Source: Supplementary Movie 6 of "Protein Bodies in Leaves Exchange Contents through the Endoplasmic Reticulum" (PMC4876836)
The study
The authors transiently express fluorescent proteins fused to one of three tags (Zera, ELP or hydrophobin-I) in Nicotiana benthamiana leaves by Agrobacterium infiltration. The tags induce protein bodies, round protein stores. The authors compare how these form, how they pack their contents, how they behave in the cell and how they relate to the endoplasmic reticulum.

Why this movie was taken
It is the drug-treated partner of a DMSO control time-lapse. The leaf expresses Zera-GFP and was treated with 25 µM Latrunculin-B, which depolymerizes actin, for 1 h before imaging. Abaxial epidermal cells were imaged live by confocal microscopy 4 days after infiltration. Green is Zera-GFP, marking the protein bodies; the paper does not explain the very faint red signal. Single panel; about 202 frames, roughly 3.5 s apart, with a printed clock running from 0 to about 11 min 34 s. The colour bar beside the clock is a time label. Scale bar 10 µm.

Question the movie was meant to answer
How do Zera protein bodies behave over time in leaf cells treated with an actin-depolymerizing drug, and does their behaviour depend on actin filaments?

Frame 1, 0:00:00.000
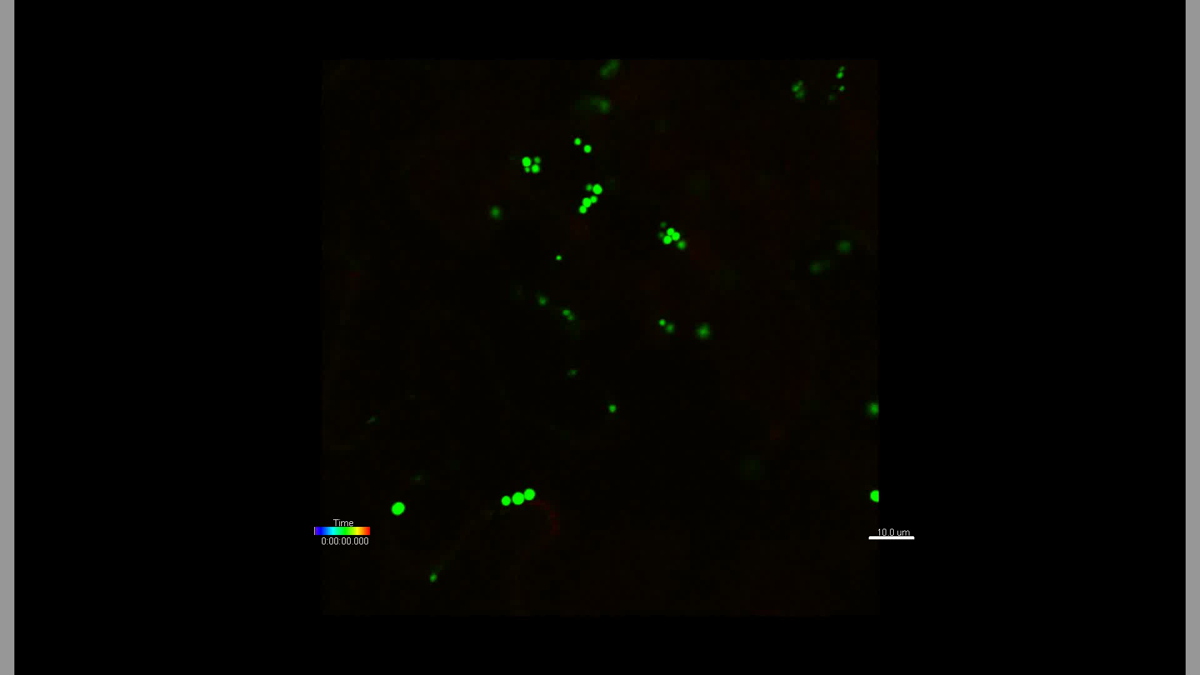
These are epidermal cells on the leaf underside, where a large vacuole typically presses the cytoplasm into a thin cortical layer crossed by strands. The ER runs through that layer, and the cells make Zera-GFP on it. Zera is a proline-rich domain from maize gamma-zein. In other work its cysteines and repeats make the chains cross-link and pack in the ER lumen, so the protein stays there and condenses into membrane-bounded bodies. In untreated leaf epidermis, myosins pulling along actin bundles drive streaming and remodel the ER, which can carry such bodies with it. Latrunculin-B binds actin monomers, so filaments that turn over are not rebuilt. After an hour of drug, the movie tests whether the bodies still travel.

Four days after infiltration, the cells have already packed Zera-GFP into discrete round bodies, from about 1 to 3 µm across. Almost no ER network shows at this display setting, so most of the visible fusion protein is in the bodies. Many touch in groups of about four to six, and three sit in a row, yet each keeps its own outline: they are clustered, not fused. Dimmer, blurred bodies probably lie at other depths. One frame cannot show whether they are moving, or whether actin is fully lost.

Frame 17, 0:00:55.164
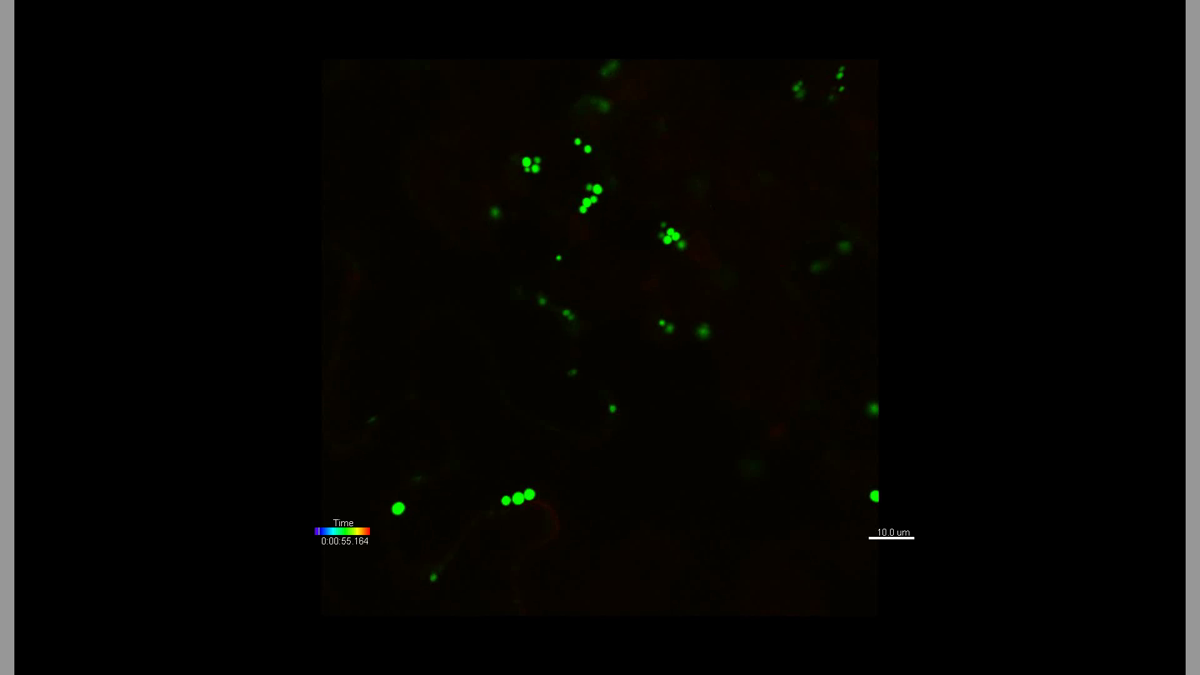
The protein bodies are stationary: over 55 s every one I can follow, isolated or clustered, large or small, keeps its place to within a fraction of a micrometre. Streaming in other work reaches about a micrometre per second, but bodies in the DMSO partner mostly move more slowly, in fits and starts. Even so, about three in ten bodies tracked there shift more than 1 µm within a minute, and one is carried about 4 µm. Stillness across the whole field here therefore fits loss of the actin tracks that myosins pull along, although actin itself is not seen.

The bodies do not visibly jiggle or drift apart either, so something probably holds them passively, such as the surrounding ER membrane or the crowded cytoplasm squeezed between vacuole and cell wall. In support, some small bodies lie along a very faint lobed contour, probably cytoplasm following the wavy edge of a pavement cell. The touching groups neither fuse nor separate, consistent with separate, densely packed stores.

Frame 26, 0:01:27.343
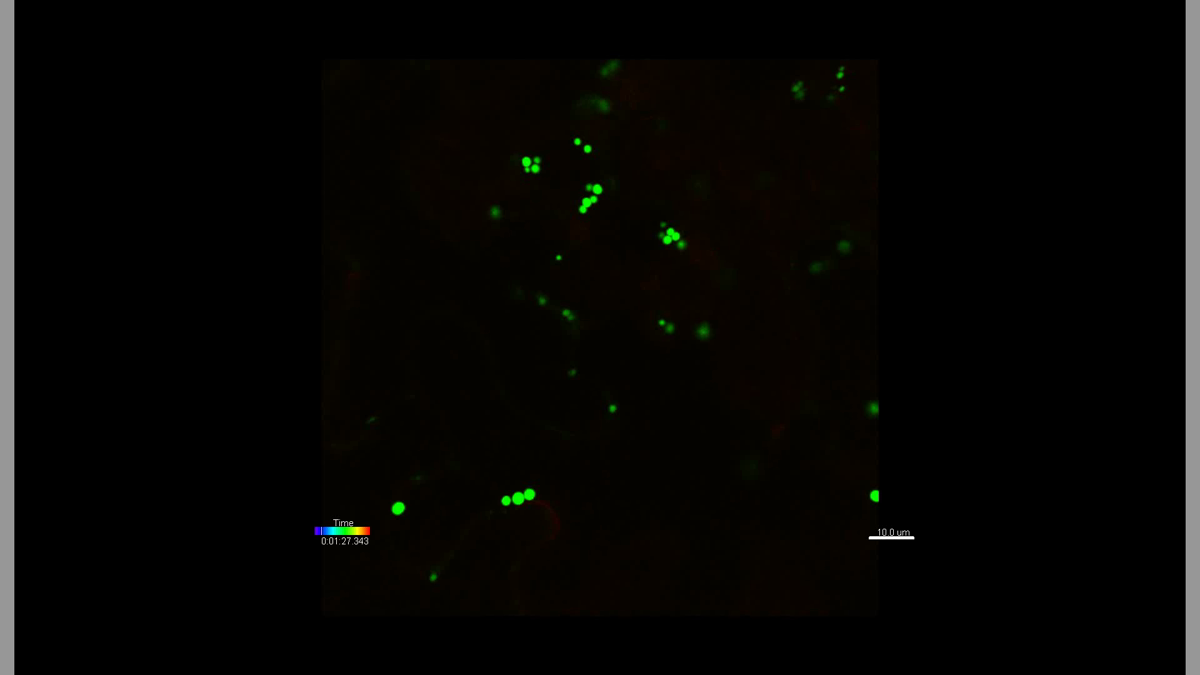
The protein bodies remain parked for another 32 s, with no body making even a brief run, so neither fast streaming nor the stop-and-go hops typical of myosin-driven organelles shows up here. Isolated bodies, the row of three and the larger clusters keep both their positions and their spacing.

The surroundings appear just as still. The faint strand running from a lone small body toward the row of three, probably ER or thin cytoplasm carrying a little Zera-GFP, keeps its course, as does the faint lobed contour along which other bodies lie. That suggests the bodies sit in cytoplasm that has itself stopped moving, rather than having detached from a flow that continues around them. The signal is too weak to rule out fine ER remodelling, and stillness alone cannot separate actin loss from a general drop in cell energy or health. Body size and brightness also hold steady, with no visible growth or fusion.

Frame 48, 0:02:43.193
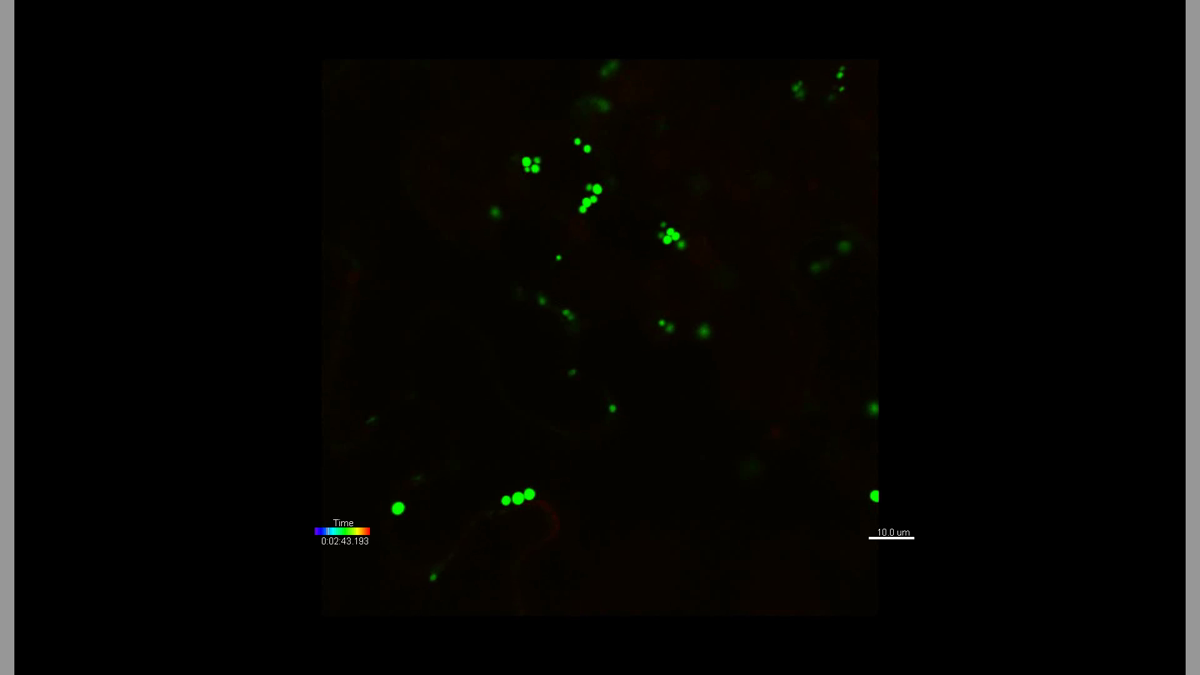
The protein bodies stay immobilised for a further 76 s, and none is carried right into or out of the focal plane. Depth is not perfectly fixed, however: some dim bodies grow about a tenth brighter while others fade by nearly as much, and both kinds lie in clusters and alone. Bleaching cannot brighten bodies, so the simplest reading is a very slow shift of focus through leaf tissue in which the bodies themselves stay put.

The smallest bodies are the most telling. If they were free in fluid cytoplasm, they should wander more than the large ones by thermal motion, probably by around a micrometre in this time even at a viscosity a hundred times that of water. Yet the lone small body below the clusters holds its place as firmly as the row of three. This strengthens the idea that the bodies are held, probably by ER membrane or by confinement in the thin cortical cytoplasm, as well as lacking a motor-driven push.

Clusters neither merge nor break up. The brightest bodies look saturated, so their apparently steady brightness says little about slow gain or loss of Zera-GFP.

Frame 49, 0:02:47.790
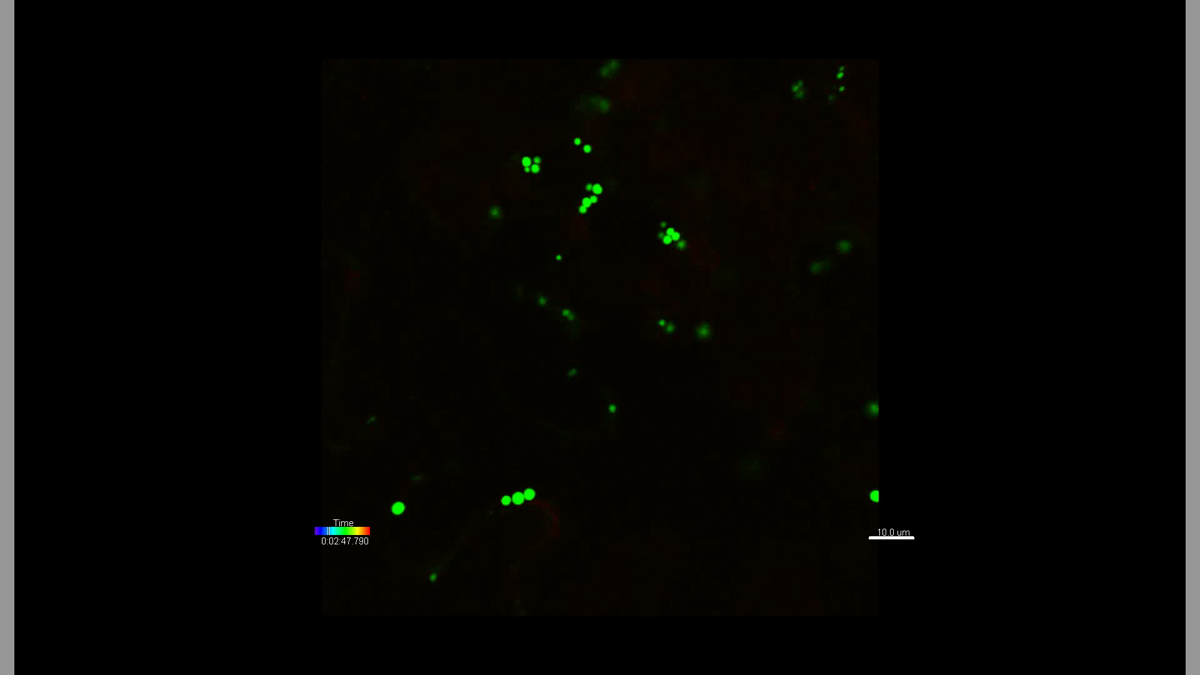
The Zera bodies did not visibly change over these 4.6 s. Isolated bodies, the row of three and the clusters all keep their places and spacing. So brief a gap excludes only a fast run: cytoplasm streaming at about a micrometre per second would have carried a body roughly 5 µm. Bodies in the DMSO partner usually move only a few tenths of a micrometre or less in such a time, so this pair adds little on slower or occasional movement, and samples only one moment.

The faint strand leading toward the row of three and the lobed contour look patchier but follow the same course. Background everywhere turns grainier at this moment, from image encoding, so the patchiness is not ER or thin cytoplasm remodelling. The bodies therefore still appear to lack active transport and to be passively held, as expected if Latrunculin-B has removed the actin tracks.

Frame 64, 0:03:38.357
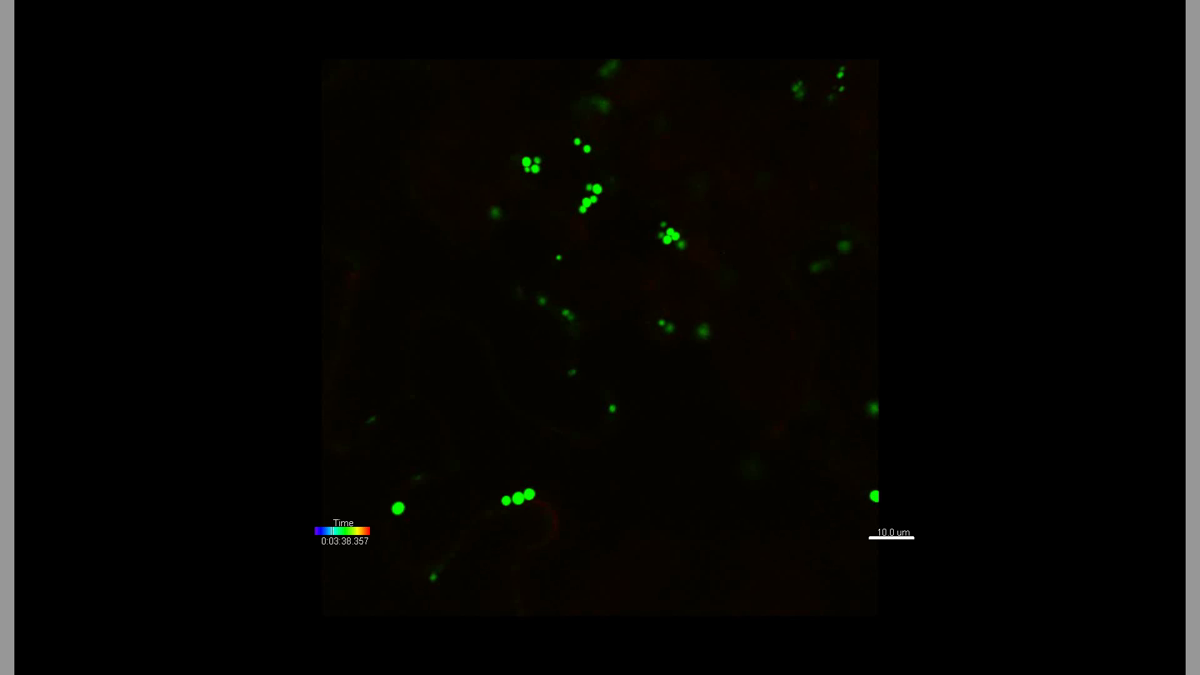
The Zera bodies remain immobile for another 51 s. Isolated bodies, the row of three and the clusters hold their places throughout this stretch, not just at its two ends, so the absence of short out-and-back hops no longer rests on a single close pair of time points. Brief excursions lasting only a few seconds could still be missed.

Nearly four minutes in, the bodies show neither progressive slowing nor any return of movement. The cells had therefore probably reached this arrested state during the hour of Latrunculin-B before imaging, and the movie records a stable end state rather than the drug taking hold.

The faint lobed contour and the strand near the row of three also keep their course, with only flicker in their weak signal. The cell shows no obvious shrinkage or collapse, which argues against gross damage as the cause of the stillness, though not against a subtler loss of energy.

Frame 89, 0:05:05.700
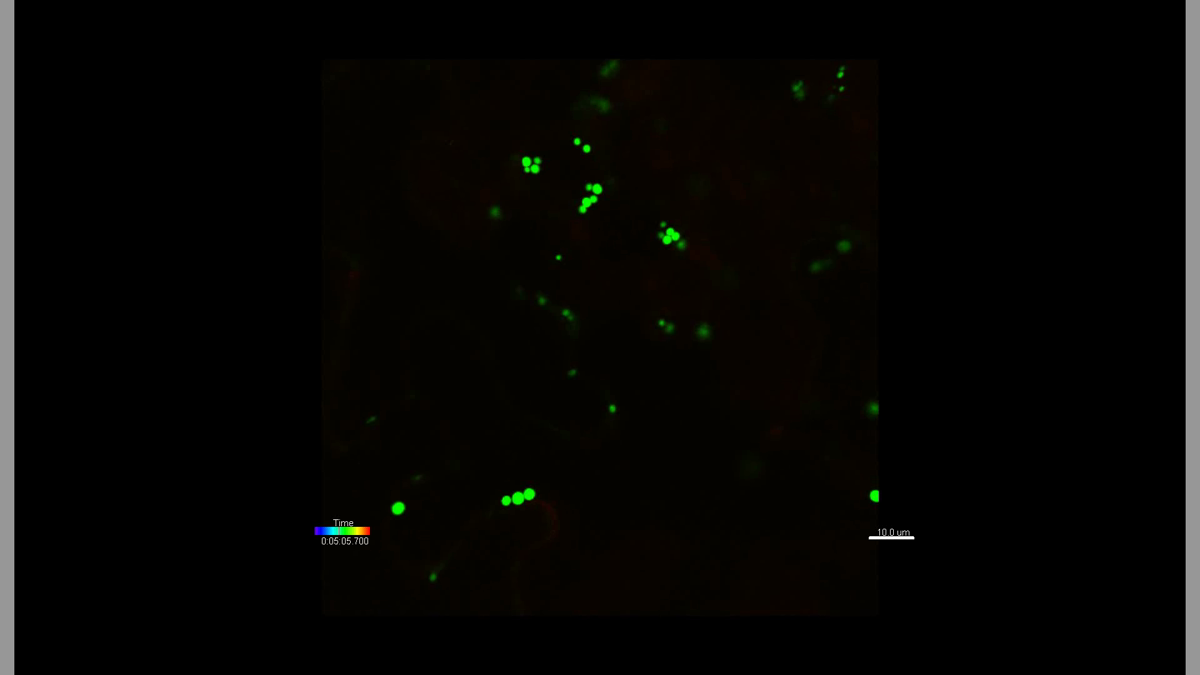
The Zera bodies stay arrested for another 87 s, passing five minutes without any visible travel. Clusters also keep their arrangement in the plane: the row of three does not bend, and the groups of four to six neither rotate nor reshuffle. Whatever holds the bodies therefore seems to restrain each member, as expected if they are packed together or share surrounding ER, though contact alone could also do this.

Latrunculin-B does not target microtubules, so these were probably still present. In Arabidopsis, ER extends along microtubules at about 0.1 to 0.4 µm per second, well below its actin-driven speed [PMC7606470]. No such creep is visible in the bodies, so any remaining microtubule-based force is too weak to shift them measurably here.

No new body appears and none disappears, which suggests that formation and turnover are slow relative to minutes. Dim bodies do keep changing gradually: some have lost about a quarter of their signal since the start, while others have gained a third or more. Losses and gains run together across the field, so a slow shift of focus explains them better than turnover of Zera-GFP.

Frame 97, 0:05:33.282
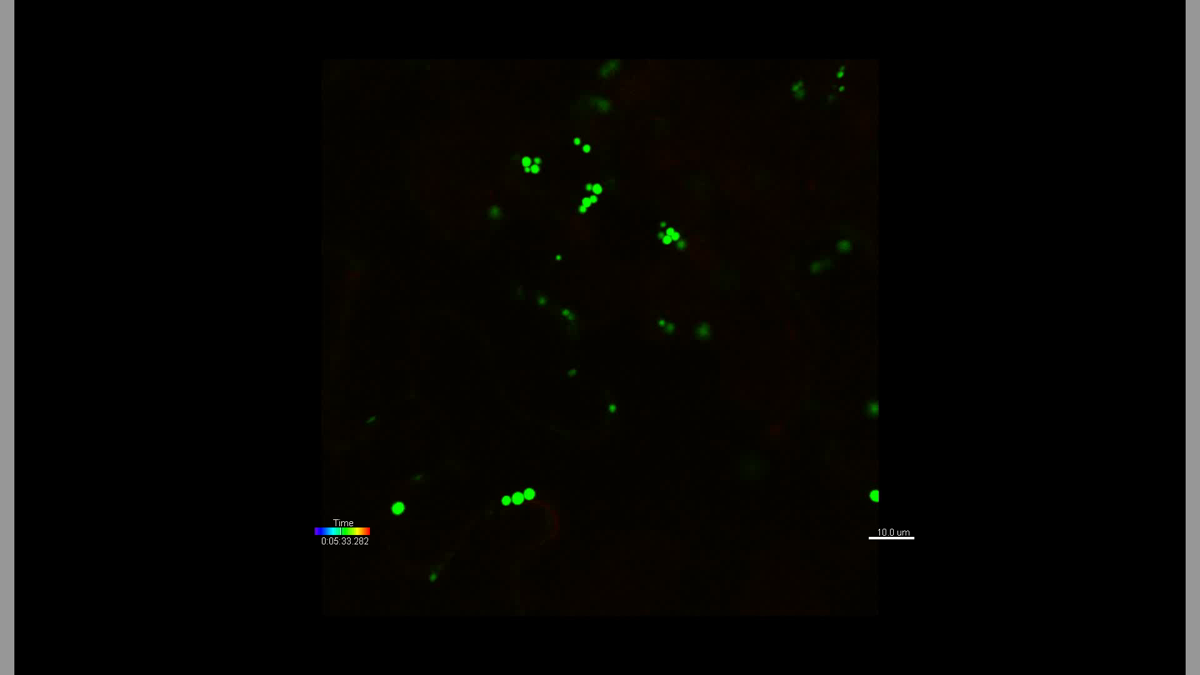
The Zera bodies remain arrested for another 28 s, and even steps as short as 2 to 7 s show no out-and-back hops, which narrows the room for the brief excursions I said could be missed. Isolated bodies, the row of three and the clusters hold their places to within roughly 0.3 µm. Any steady drift over this interval is therefore below about 0.01 µm per second, around a hundredfold slower than typical streaming, as expected if myosins have lost usable actin tracks.

The faint unexplained arc beside the row of three also stays put. If it is autofluorescence from a cell wall, which is only a guess, it offers a fixed landmark showing that these bodies are still relative to the cell's boundary. The dim strand and lobed contour fade in and out near background without a clear change of course, so they say nothing new about ER remodelling.

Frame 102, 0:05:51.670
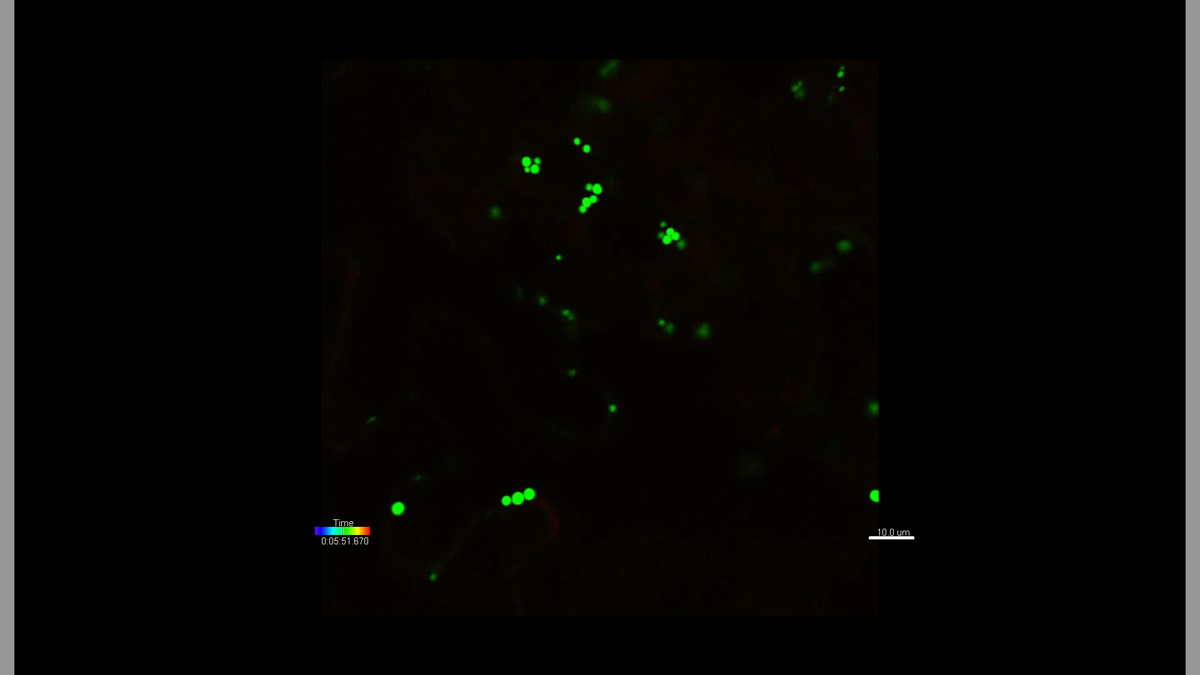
The Zera bodies did not visibly move in these 18 s. Isolated bodies, the row of three and the clusters keep their places and spacing through steps of about 2 to 5 s, with no hop, fusion or separation.

The arrest is also shared across the whole field: bodies along the lobed contour, in the upper clusters and at the far edges are equally still. If the contour and the arc near the row of three mark cell borders, these bodies probably belong to more than one epidermal cell. A treatment acting across the tissue, such as Latrunculin-B, then explains the stillness more easily than one damaged or dying cell, although stress from mounting or infiltration could also be widespread.

The lobed contour is slightly easier to trace now but follows its earlier course. That change is within flicker, so it gives no evidence of renewed cytoplasmic flow or ER remodelling.

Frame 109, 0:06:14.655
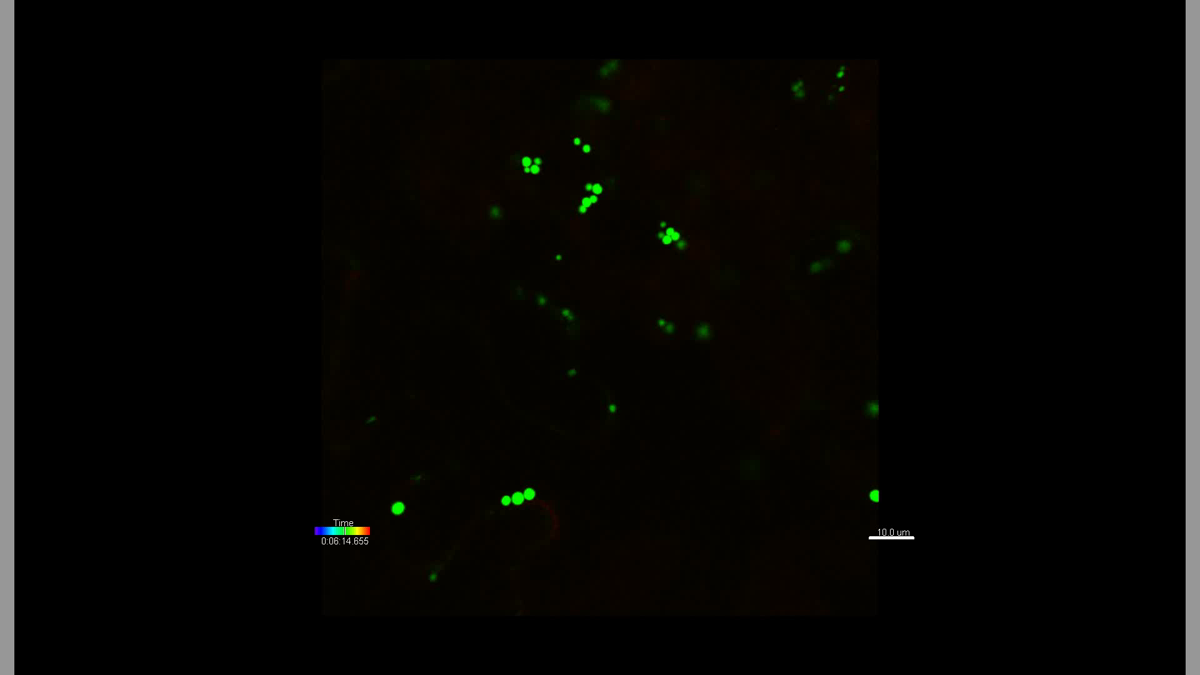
The Zera bodies did not visibly move in these 23 s, and through steps of about 2 to 7 s none hops, fuses or separates. Just past the middle of the recording, the arrest shows no sign of reversing, so the cells have not regained enough motor-driven transport to shift even the smallest bodies. That fits continued loss of usable actin tracks under Latrunculin-B, although the movie does not show actin itself.

The large body cut by the field edge adds a sensitive check: the same part of it stays in view, so the leaf tissue is not sliding sideways or stretching measurably. The bodies are therefore unlikely to be moving together in the plane in a way their mutual spacing would hide. This check is blind to depth, where a slow focus shift continues. The unexplained arc beside the row of three and the lobed contour look fainter, but only within their usual flicker, which gives no evidence of ER or cytoplasmic rearrangement.

